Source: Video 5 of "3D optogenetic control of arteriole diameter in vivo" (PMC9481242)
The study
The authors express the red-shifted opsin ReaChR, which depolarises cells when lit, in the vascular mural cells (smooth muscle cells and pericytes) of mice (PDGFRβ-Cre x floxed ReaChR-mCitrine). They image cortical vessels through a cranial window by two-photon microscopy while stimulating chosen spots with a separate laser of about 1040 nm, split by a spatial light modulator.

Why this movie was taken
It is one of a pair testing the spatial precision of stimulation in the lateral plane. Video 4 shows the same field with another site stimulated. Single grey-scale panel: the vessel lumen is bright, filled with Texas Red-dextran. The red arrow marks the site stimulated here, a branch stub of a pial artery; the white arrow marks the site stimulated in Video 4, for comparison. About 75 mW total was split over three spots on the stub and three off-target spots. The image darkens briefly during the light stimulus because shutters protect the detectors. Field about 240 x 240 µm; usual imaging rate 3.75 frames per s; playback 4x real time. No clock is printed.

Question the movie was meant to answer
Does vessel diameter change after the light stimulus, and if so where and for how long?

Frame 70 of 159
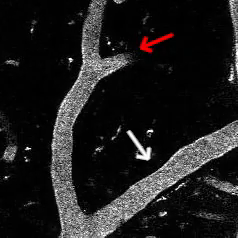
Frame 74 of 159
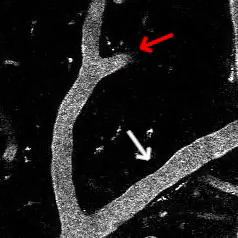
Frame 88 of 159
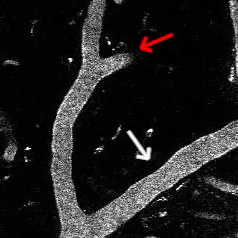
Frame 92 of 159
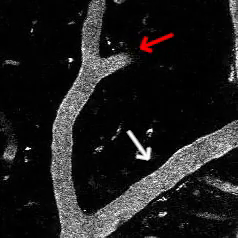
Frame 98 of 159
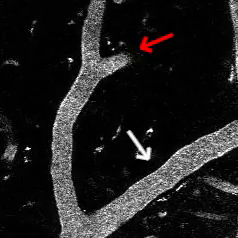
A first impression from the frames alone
Delayed focal dilation at an unstimulated site, after the stub has reopened. The frames show the waist lumen widening from rest to about 12% above rest within roughly 2 to 3 s, starting about 5 s after the light, when the stub is nearly back to its resting width. The adjacent stretches change by about 2% or less. A pressure rise or pure focus drift should affect the whole limb, and a speck beside the wall is pushed outward, so the muscle there probably lost tone. The background predicts constriction at the stub and nothing here. Candidates (inference) are spontaneous vasomotion of a small group of muscle cells, a delayed endothelial or nitric oxide signal, flow redistribution after the stub constricts, or an effect of one of the three off-target spots, whose positions are not marked.

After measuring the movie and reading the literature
A small stretch of brain artery relaxes alone
In one recording, about six seconds after light made a nearby branch constrict, a narrow stretch of the same brain artery about 20 micrometres long widened by about 13% while vessel 40 micrometres away hardly changed; whether the light caused it or it was spontaneous cannot be settled without an unlit recording.

What is missing comes first: there is one trial, no unlit run, no depth stack and no muscle signal. The event can be measured; its cause cannot be tested.

A pial artery in an opsin-expressing mouse was lit at a branch stub. The stub narrowed by about 16% at 1.5-3 s and was near rest by 5 s. On the other limb, not targeted in this run, a short waist then opened. After halving the file, which stores each image twice, the waist rises by about 13%, half of it by 6.3 s, over about 20 um. Vessel 40-45 px away stays within about 4% of rest, though the near shoulders rise by up to 6.6%. Both walls move outward. Lumen brightness is constant; the far wall is about 15% softer, so a slight tilt is possible but a global focus change is unlikely. The first reader's event is confirmed; it also outlasts frame 104.

Its meaning is less clear. A second stretch, on the left limb, widened by about 8% at 11-12 s. Two focal widenings at different times fit local, uncoordinated muscle activity, and the left limb already fluctuated before light. But that second stretch had narrowed by 4-7% after the pulse, so it may be a rebound. None of the 3 other movies measured shows a comparable event; the controls are other mice without opsin.

The vessel carries more tone than in Video 4 (width ratios 0.84 and 0.72), and the waist at its widest is still narrower than its neighbours: it looks like partial loss of a local narrowing. The narrowing lies at the edge of site 2's spots (Fig 4F) and is the largest on that limb relative to Video 4, so an earlier stimulation may have left it. Against that, it matches Video 4's slow-recovery profile only weakly, and recording order is unknown.

The paper does not report the event. Fig 4G's five-trial mean at the untargeted site stays near zero, and the population window ends at 5 s. That speaks against a reproducible response to light, but Video 5 may not be among those trials.

The nearest paper, PMC10942987, reports spontaneous vasomotion coordinated over 17.5-27.5 um in mouse pial arterioles, with amplitude near 3%. What is left as new is one unusually large local relaxation.

My reading is spontaneous local vasomotion, about 50%; a light-linked delayed signal, 22%; release of a lingering constriction, 20%; an off-target spot or artefact, 8%. Seen: walls, timing, extent. Inferred: loss of muscle tone and its cause.

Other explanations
1. RELEASE OF A LINGERING CONSTRICTION at a site targeted in another run, about 20%. For: the waist overlaps the upstream edge of site 2's spots (Fig 4F; placed by eye); the Video 5/Video 4 resting-width ratio is lowest on the measured right limb at 64-67 px, where the dilation peaks (67 px); profile correlation r = -0.84 and -0.88 at two alignments, one limb, neighbouring positions not independent; correlation with the acute Video 4 constriction is -0.79 to -0.80. Against: correlation with Video 4's late residual is weak (-0.40, -0.21) and the slowest stretch is at 58-62 px, slightly off; the waist is steady for 5 s, then opens; recording order is not given; it does not explain the left limb, where the ratio shows no local dip (0.75).

2. LIGHT-LINKED DELAYED SIGNAL, about 22% (conducted or endothelial signal, nitric oxide, flow redistribution). For: it follows the pulse in the only trial; a slow rise starts at about 3.6 s, while the stub is still constricted; the second event follows a light-linked narrowing; Fig 5F shows a late focal overshoot at a lit site. Against: the mid left limb between stub and waist does not dilate; Fig 4G's five-trial mean at site 2 shows no rise, though Video 5 may not be among those trials.

3. OFF-TARGET SPOT, about 4%. Positions are not drawn. Opsin activation should constrict, quickly.

4. FOCUS, TILT OR MOVEMENT, about 4%. For: far-wall slope falls 15%, and the left limb's bend shifts sideways without widening. Against: constant brightness, both waist walls move out, distant vessel steady.

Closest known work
PMC10942987 (opened), the nearest. Same: two-photon imaging of pial arterioles in anaesthetised mice, spontaneous vasomotion with coordinated stretches of 17.5-27.5 um. Differs: about 0.15 Hz rhythm, mean radius amplitude about 3.3%, pentobarbital, no optogenetics. What is left as new: one unusually large (+13%), single relaxation of one waist, seen once, at the edge of a spot targeted in another run.

PMC8294852 (opened). Same: smooth-muscle calcium is inversely related to diameter during spontaneous vasomotion. Differs, and counts against the reading: muscle signals are described as synchronous.

PMC10933034 (opened). Review of focal tone through asynchronous calcium waves; it concerns constriction, and it separates these waves from synchronous vasomotion.

PMC10849963 (abstract only). Single axons dilate the arterioles they innervate; not tested here.

PMC9481242 (source, opened). Fig 5F overshoot at a lit site.

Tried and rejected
Duplicate frames: present, halved. Global focus, brightness or drift: unlikely; far wall 15% softer. Whole-limb pressure change: rejected, stretches 40-45 px away flat. Event limited to frames 82-104: rejected. Waist as the only focal widening: rejected, a second on the left limb. Left-limb event as release of a local narrowing: not supported, ratio flat at 0.75. Higher tone predicts dilation: not supported on the left limb (r = +0.32). Two of five control segments failed and were dropped. Registration to Video 4 is approximate (0-4 px in x, 6-8 px in y). Not run: edge sharpness of the left-limb event, width measurement in Video 1. Cannot be run: sham, repeat trials, depth stack, calcium.

